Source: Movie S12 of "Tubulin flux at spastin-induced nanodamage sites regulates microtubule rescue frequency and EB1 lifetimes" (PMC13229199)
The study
The authors rebuild microtubules from purified proteins on glass, with no cells, and film them by TIRF microscopy. Spastin uses ATP to pull tubulin subunits out of microtubules. They test how spastin and the soluble tubulin concentration affect microtubule behaviour.

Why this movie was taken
It shows dynamic microtubules at the higher of two main tubulin concentrations (12 µM; a companion movie uses 7 µM), with 20 nM spastin, 1 mM ATP and 50 nM EB1-GFP. Microtubules are magenta. EB1-GFP is cyan; EB1 is known to bind tubulin lattice in the GTP or GDP-Pi state, which is enriched at growing ends. Spastin is not shown in a colour of its own. Single panel. The authors' red, cyan and green arrows may mark selected events. The clock reads 50.0 s in the last frame; the first frame has no clock. Frame interval and exact moment of spastin addition are not stated. Scale bar 5 µm.

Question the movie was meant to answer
With spastin, ATP and 12 µM tubulin, what happens over time to the microtubules' lengths, ends and number, and where is EB1 found?

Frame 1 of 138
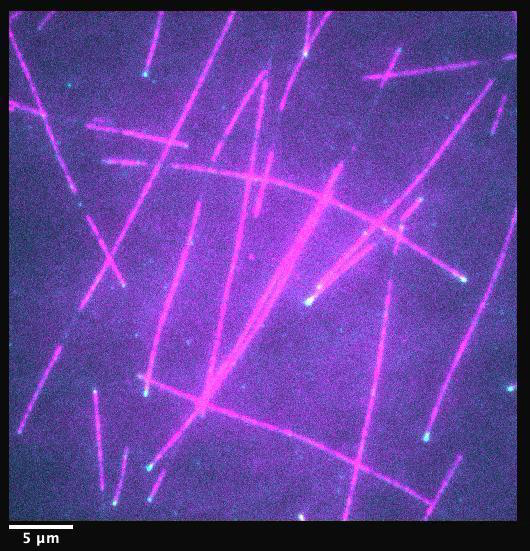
The system is a minimal cytoskeleton: purified tubulin, EB1 and spastin on glass, with no cell to regulate them. Microtubules lengthen as GTP-tubulin joins their ends, and the subunits hydrolyse GTP once built in. A cap of not-yet-hydrolysed subunits protects a growing end; losing it typically triggers rapid shrinkage. EB1-GFP reports that cap. Spastin, known from other work to act as an AAA ATPase hexamer that grips tubulin tails, uses ATP to pull subunits from the shaft. Damage may then widen into a cut or be refilled by soluble tubulin, so the experiment asks which outcome prevails at 12 µM and what becomes of the new ends.

Now the population is dense and mostly long, with many microtubules spanning 10 µm or more and some overlapping or bundled. EB1 is concentrated at one tip of many of them, consistent with capped, growing plus ends, though growth itself needs later frames. Fainter EB1 spots also sit along a few shafts, possibly GTP-rich repair sites or simply another microtubule's end. Several aligned segments are separated by gaps, some bridged by faint signal. These could be cuts already made by spastin, but dimly labelled seeds would look similar, so this frame alone cannot date any severing.

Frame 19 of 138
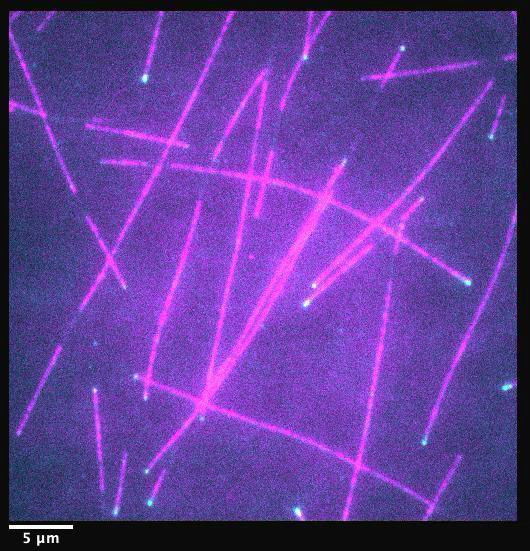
The microtubules are growing by tip assembly, and no shaft is visibly cut or shortened. Most EB1-marked ends advance by roughly 0.2–0.4 µm, one near the lower left by about 0.6 µm, each EB1 spot staying at the moving tip. The tips travel outward in different directions while the field as a whole shifts by under 0.1 µm, so this is assembly and not drift. It supports the idea that these ends are capped and that tubulin addition outpaces loss at most of them. EB1 brightness flickers as tips advance, probably because caps and binding fluctuate. One short microtubule near the right edge gains a clear EB1 spot while extending slightly, consistent with a growing end building a larger cap.

The gaps between aligned segments neither widen nor fill, and no rapid shrinkage follows. That makes fresh cuts less likely and dimly labelled, stabilised seeds with polymer grown from both sides more likely. Several faint EB1 spots along shafts do not last, so they give no firm evidence of repair. If spastin is already present, it is not yet doing damage that can be seen.

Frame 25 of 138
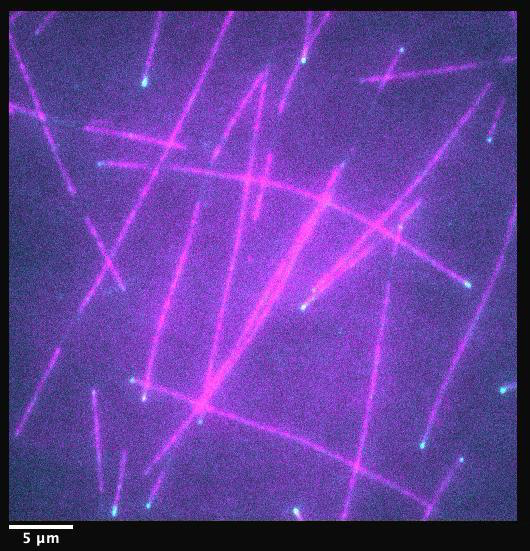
The microtubule network stays intact and close to the same length over this short interval, with slow addition at the capped tips and no visible severing. Crossings and unmarked ends shift together with the EB1-marked tips by about 0.2 µm, so most of the motion in these few frames is whole-field drift. What remains at the best tips is about 0.1–0.2 µm of further outward growth, which continues the advance seen before and brings several of them to roughly 0.4–0.5 µm in total.

EB1 is more informative. The upper end of a short microtubule near the lower right corner picks up an EB1 spot that is still there now, probably a cap strengthening as assembly resumes. Other ends brighten and fade without shortening, which fits fluctuating caps and EB1 binding rather than catastrophe.

The shafts look fainter in the last two frames, but they fade together and look softer, so a focus change is likelier than subunits being stripped from every shaft at once. The gaps remain unchanged.

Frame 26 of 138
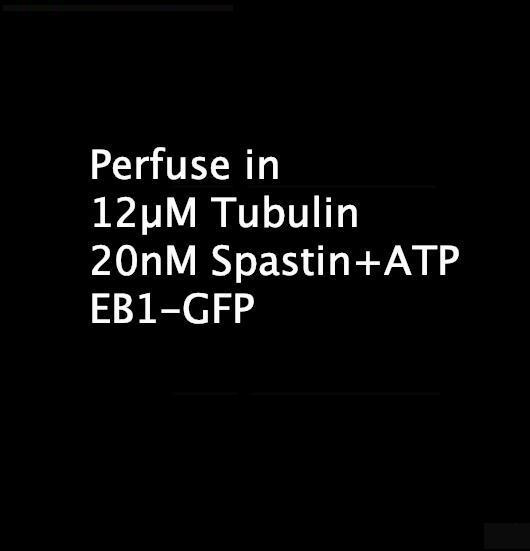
Spastin is only now being introduced: the title card announces perfusion of 12 µM tubulin, 20 nM spastin with ATP, and EB1-GFP, and no microtubules are visible in this frame. The earlier frames are therefore most likely the baseline before spastin, and their intact shafts say nothing about resistance to it. The gaps between aligned segments are also unlikely to be spastin cuts, which strengthens the dimly labelled seed explanation.

The baseline is thus a population of long, nearly straight microtubules, many with EB1-marked, probably capped tips that grow slowly. Exchanging the solution brings in the severing enzyme and its fuel while supplying tubulin that could extend ends or fill damage. From other work, severing enzymes create lattice defects that free tubulin can fill, and such fresh GTP-tubulin islands can oppose disassembly [PMC7280784]. Cuts may therefore lag behind enzyme arrival. The perfusion itself could also shift, bend or detach microtubules, so new gaps need comparing with this baseline.

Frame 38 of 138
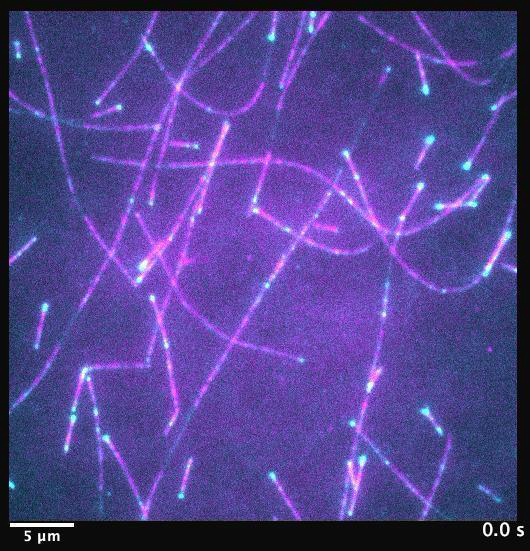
The microtubules are now in the spastin mix, and the network has come through the solution exchange changed: many shafts are still long and continuous at clock zero, but few lie where they did before. Shafts that were nearly straight are now bowed or bent, and short pieces have appeared between them. This is the start of the timed record but not necessarily the moment spastin arrived, so flow, growth and some severing could all have acted in the unrecorded interval.

EB1 marks many tips, and several short microtubules carry it at both ends, consistent with GTP-rich lattice at both plus and minus ends. These could be newly arrived microtubules or severed fragments; a single timed frame cannot tell. EB1 spots are roughly three times as numerous as before perfusion, although the two recordings may not be displayed alike, and they dot several shafts, notably the long central diagonal and the long vertical microtubule to its right. Tubulin refilling spastin-made damage could bind EB1 there, but the tips of bundled or overlapping microtubules would look the same.

Some dim stretches sit where they did before perfusion, as fixed, weakly labelled seeds should. Nothing here yet shows severing in progress.

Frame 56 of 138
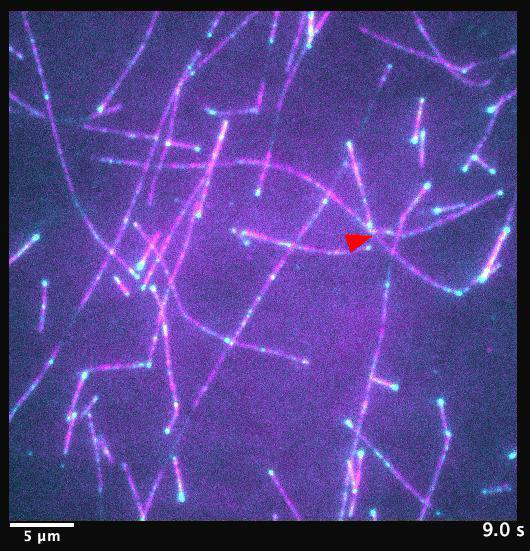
Spastin is now severing shafts, and several of the new ends survive instead of shrinking away. Near the top, a previously continuous microtubule breaks within the first second. Its lower cut end retreats about 1.1 µm by 4.5 s, near 20 µm per minute, a rate that fits ordinary depolymerisation of exposed GDP lattice. It then stops, carries EB1 from that moment and holds its position to 9 s, as if it had regained a GTP cap, probably because 12 µM tubulin quickly feeds the end. The authors' red, cyan and green arrows follow such ends in turn; in the companion 7 µM movie they mean depolymerisation, pause and rescue, which fits here.

Two microtubules at lower left also separate into pieces, one cut end already carrying EB1 at 4.5 s. The curved one in the upper left loses several micrometres around 3–4 s, leaving a short piece. That is too fast for depolymerisation, and the piece's free side fades gradually instead of ending sharply, so the rest has probably lifted out of the thin illuminated layer. A new break appears to be opening at the central crossing.

Loosely tethered microtubules also swing, so not every new arrangement is a cut. Two short ones at upper right meet EB1-marked tip to tip, then slip past each other without joining. Most long shafts persist.

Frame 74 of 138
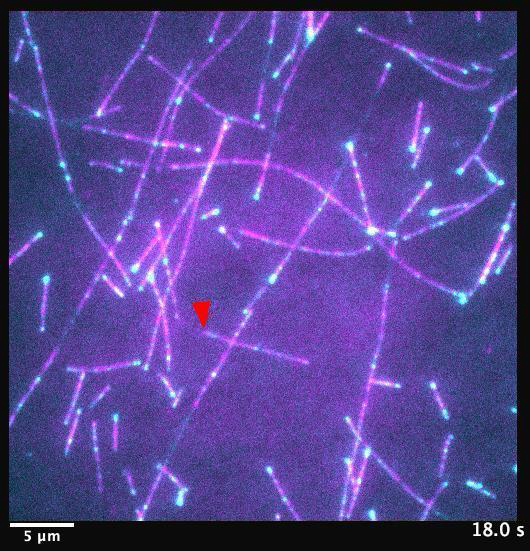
Spastin keeps cutting, and the network is turning into more numerous, shorter microtubules rather than dissolving. The curved microtubule near the centre parts at its bend at about 17 s. The bent one at lower right falls into three pieces by 16 s, and the chains at lower left lose several short fragments. Bends may be sites where a nearly severed shaft hinges before it parts.

Many fragments survive and carry EB1 at one or both ends. At the central crossing, EB1 brightens within about 2 s of the marked break and persists, while the shaft, which fades there briefly, looks continuous again by about 12 s. The long diagonal is marked as losing subunits at 13.5 s but only half a second later as rescued, with EB1 spots about 0.6 µm apart beside the marked site and no obvious retreat. Tubulin at 12 µM probably caps such ends before much GDP lattice is lost. Just below a second bright EB1 spot farther up the diagonal, the shaft then grows dim by 18 s.

Outcomes differ: one lower-left piece shortens or works loose. The curved microtubule that vanished near the top reappears along its old line between 10.5 and 11 s, rejoining the piece left behind. Several micrometres cannot grow that fast, so it had lifted away and swung back, not disassembled.

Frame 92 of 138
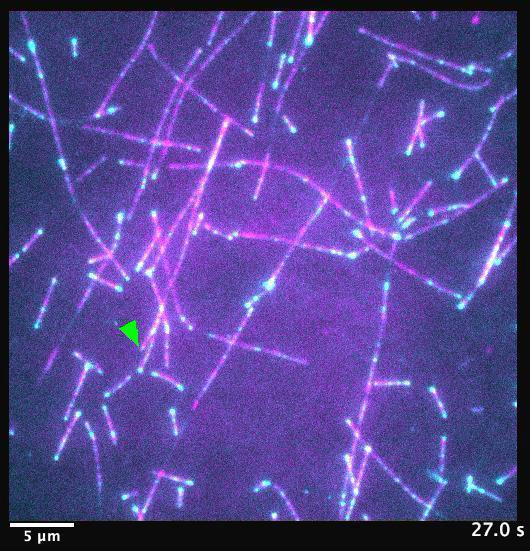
Spastin keeps cutting shafts, and soluble tubulin probably caps many of the new ends before they can shrink far. The central shaft that parted at its bend leaves its right-hand piece almost full length, and by 23–25 s EB1 is clear at that piece's cut end, consistent with a GTP-rich cap. At lower left, a near-horizontal microtubule bends, then parts at about 22.5 s. Its right-hand piece swings up beside the neighbouring bundle, so the stage marked as a pause is mostly pivoting, with at most modest shortening.

On the long central diagonal, the bright upper EB1 spot creeps steadily along the shaft toward the lower one, about 0.5 µm from 18 to 27 s, roughly 3 µm per minute. That is how a growing, capped end behaves and is not what a fixed repair patch would do, although a microtubule lying along the diagonal could supply it. The stretch between the two spots kinks sideways at 27 s, so it is flexible or already cut, perhaps squeezed by growth, but no open gap is visible yet.

Not every piece persists: the outer stretch of the long lower-left microtubule loses roughly 4 µm between 26 and 26.5 s, too fast for ordinary depolymerisation, so cutting or detachment is likelier. Elsewhere, short EB1-marked pieces accumulate, some probably drifting in rather than forming in place.

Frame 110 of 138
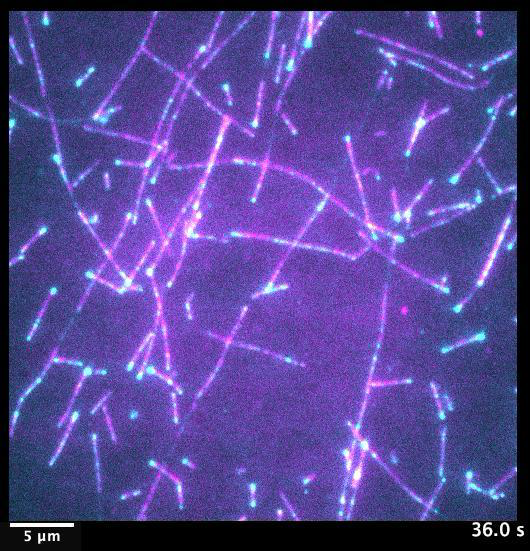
Spastin goes on breaking shafts, yet tubulin at 12 µM still preserves most of the polymer as shorter, EB1-marked microtubules; total traced microtubule length in the field is slightly higher than at 27 s, not lower. At lower left, a curved microtubule's top kinks away by 28 s. The remaining piece keeps EB1 at its new end and stays nearly the same length through 36 s, consistent with rapid capping. Another curved microtubule beside the central bundle releases an end piece of about 2 µm around 33 s, which then pivots.

The long diagonal, only kinked before, opens a clear gap between about 32 and 34 s. The short EB1-rich segment swings off the lower piece and hinges at the bright spot on the upper piece. That spot keeps creeping down the diagonal, to about 0.9 µm beyond its place at 18 s, so it is probably a growing end and tells little about whether repaired lattice resists cutting.

A curved stretch of about 7 µm appears at far lower left between 34 and 34.5 s, far too fast for growth. It has probably swung back toward the glass, so the sudden loss there at about 26 s was more likely detachment than cutting. Several short EB1-marked pieces also appear abruptly, so rising fragment number partly reflects arrivals.

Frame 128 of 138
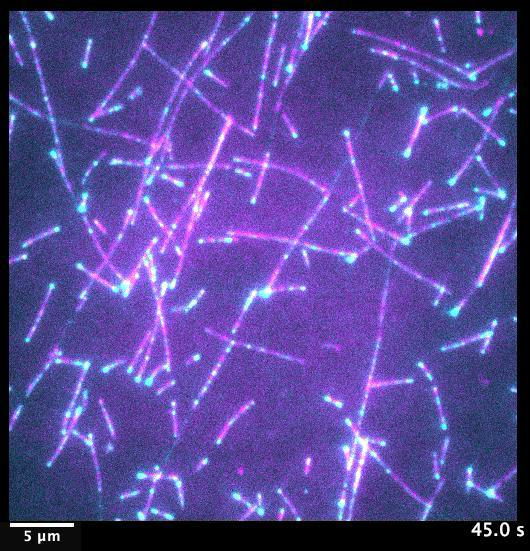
Spastin is still cutting, but tubulin addition adds polymer at the same time. A fragment of about 3.6 µm lands whole at about 36.5 s and then lengthens by roughly 0.5 µm by 45 s, with EB1 bright at its lower tip, the clearest tip growth of this interval. Across the field, traced microtubule length rises by about 14%, through growth and arrivals together.

At the long diagonal's cut, the lower piece's end advances by over 1 µm between 36 and 45 s until it almost meets the upper piece, and EB1 spots brighten along it. Much of this is movement, not assembly. From about 41–42 s an EB1 spot at the next crossing shifts upward in step with that end, and by 45 s a small gap is opening there. The stretch between, about 3.4 µm long, keeps its length: it has been cut free at the crossing and is sliding, so regrowth accounts for perhaps 0.5 µm. The EB1 spots along it are consistent with GTP-tubulin refilling damage, but not proof of it.

Elsewhere severing goes on. The central arched microtubule parts at its crossing with the diagonal between 44.5 and 45 s, and the curved stretch at far lower left breaks apart at about 44 s. A piece of about 2 µm separates from the lower-left bundle but keeps its length and EB1.

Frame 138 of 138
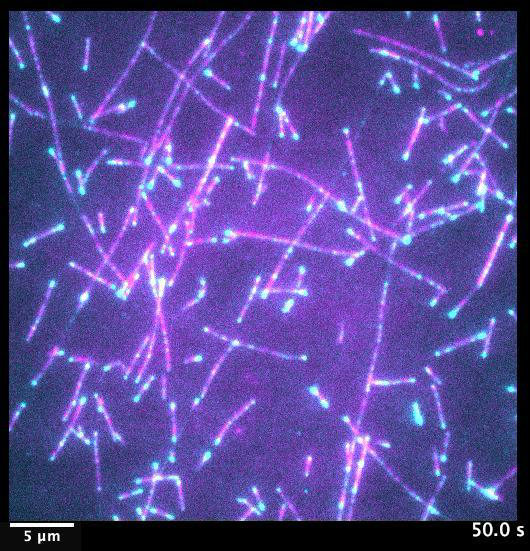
Spastin is still cutting at 50 s, and cut pieces move freely once released. The gap on the long diagonal's lower piece, which began to open at its crossing near 45 s, widens to about 1.5 µm. The released upper stretch, about 3.5 µm, slides up alongside the other piece almost intact, with EB1 at its lower end. EB1 spots had dotted this shaft before it parted, so any repair there was incomplete or too slow, though EB1 spots alone cannot prove repair, and some may mark ends already made.

The central arched microtubule looks continuous again past the diagonal by 46 s. Growth cannot close such a gap in a second, and the free end had clearly swung out of line, so its pieces have probably swung back; resealing is not shown.

Short EB1-rich pieces keep appearing whole, such as one at lower right by 46 s, so arrivals still inflate the count. Overall, the severed population ends with many more and shorter microtubules, many EB1-marked at their ends, alongside several long survivors, and total traced length is about one and a half times that at clock zero. That fits 12 µM tubulin capping and extending many cut ends, so severing fragments the polymer without dissolving it over this period.

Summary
Microtubules grow by adding GTP-tubulin at their ends, where EB1 reports not-yet-aged lattice. Spastin is known to extract subunits from the shaft, which can break it unless tubulin refills the damage. Before perfusion (frames 1–25), long, mostly straight microtubules grew slowly, many EB1-marked tips advancing 0.2–0.5 µm, and nothing was cut. After the title card (frame 26), the timed record began with many long but bent and displaced shafts, new short pieces, and more EB1 along shafts and at both ends of short pieces.

Spastin then cut repeatedly: near the top in the first second, at the central crossing around 9 s, at the central bend at about 17 s, on the long diagonal (marked at 13.5 s, openly separated by 32–34 s), and at its lower crossing from about 45 s. One cut end retreated 1.1 µm in 3.5 s, then stopped as EB1 appeared; others gained EB1 with little loss. Tubulin at 12 µM probably recapped these ends quickly. Several sudden losses were detachments: a curved microtubule near the top vanished at 3–4 s and swung back at 10.5–11 s. By 50 s the network was a crowd of short, EB1-marked pieces among surviving long shafts.

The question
The movie answers much of it. Long microtubules become shorter through cutting (frames 56–138), while many pieces keep nearly constant length and a few grow (frames 110–128). Rapid, complete shrinkage is not the usual fate. From 0 to 50 s, free ends rise about 1.8-fold and total traced length about 1.5-fold, though pieces arriving from solution contribute to both and overlaps blur the counts. In the companion 7 µM movie, also with 20 nM spastin, traced length instead falls by about a fifth between 8 and 48 s, so soluble tubulin probably decides whether cutting leads to gain or loss; this is one field each. EB1 sits at many ends, often both, and as spots along shafts. The movie does not show that EB1 spots are repair sites; at least one bright "shaft" spot creeps like a growing end. The baseline contains no cutting, but without a spastin-free perfusion the effects cannot be assigned to spastin with certainty.

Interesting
1. Short pieces, some with EB1 along much of their length, appear whole (lower right by 46 s). They could be severed fragments extended by fresh tubulin, or newly nucleated microtubules. Landing is fairly certain; origin is not. Labelling the original polymer in a different dye from the perfused tubulin would separate the two.

2. Several shafts bend sharply before parting (central bend, about 17 s). Partial subunit loss may create a flexible hinge, or bending may favour extraction. The sequence is moderately secure, the cause uncertain. Imaging labelled spastin on shafts bent by controlled flow, with ATP or a non-hydrolysable analogue, would test this.

3. EB1 on a shaft may be an end in disguise. The bright upper spot on the diagonal moved steadily by about 0.9 µm from 18 to 36 s, toward a stretch that kinked at 27 s and swung out by 34 s, so growth may have pushed it aside. The spotted lower piece still parted at its crossing from about 45 s, so EB1-positive lattice is no guarantee of protection. The movement is secure, its cause uncertain. Two-colour tubulin incorporation, tracked until breakage, would separate growing tips from refilled sites and show whether the latter are cut more or less often.

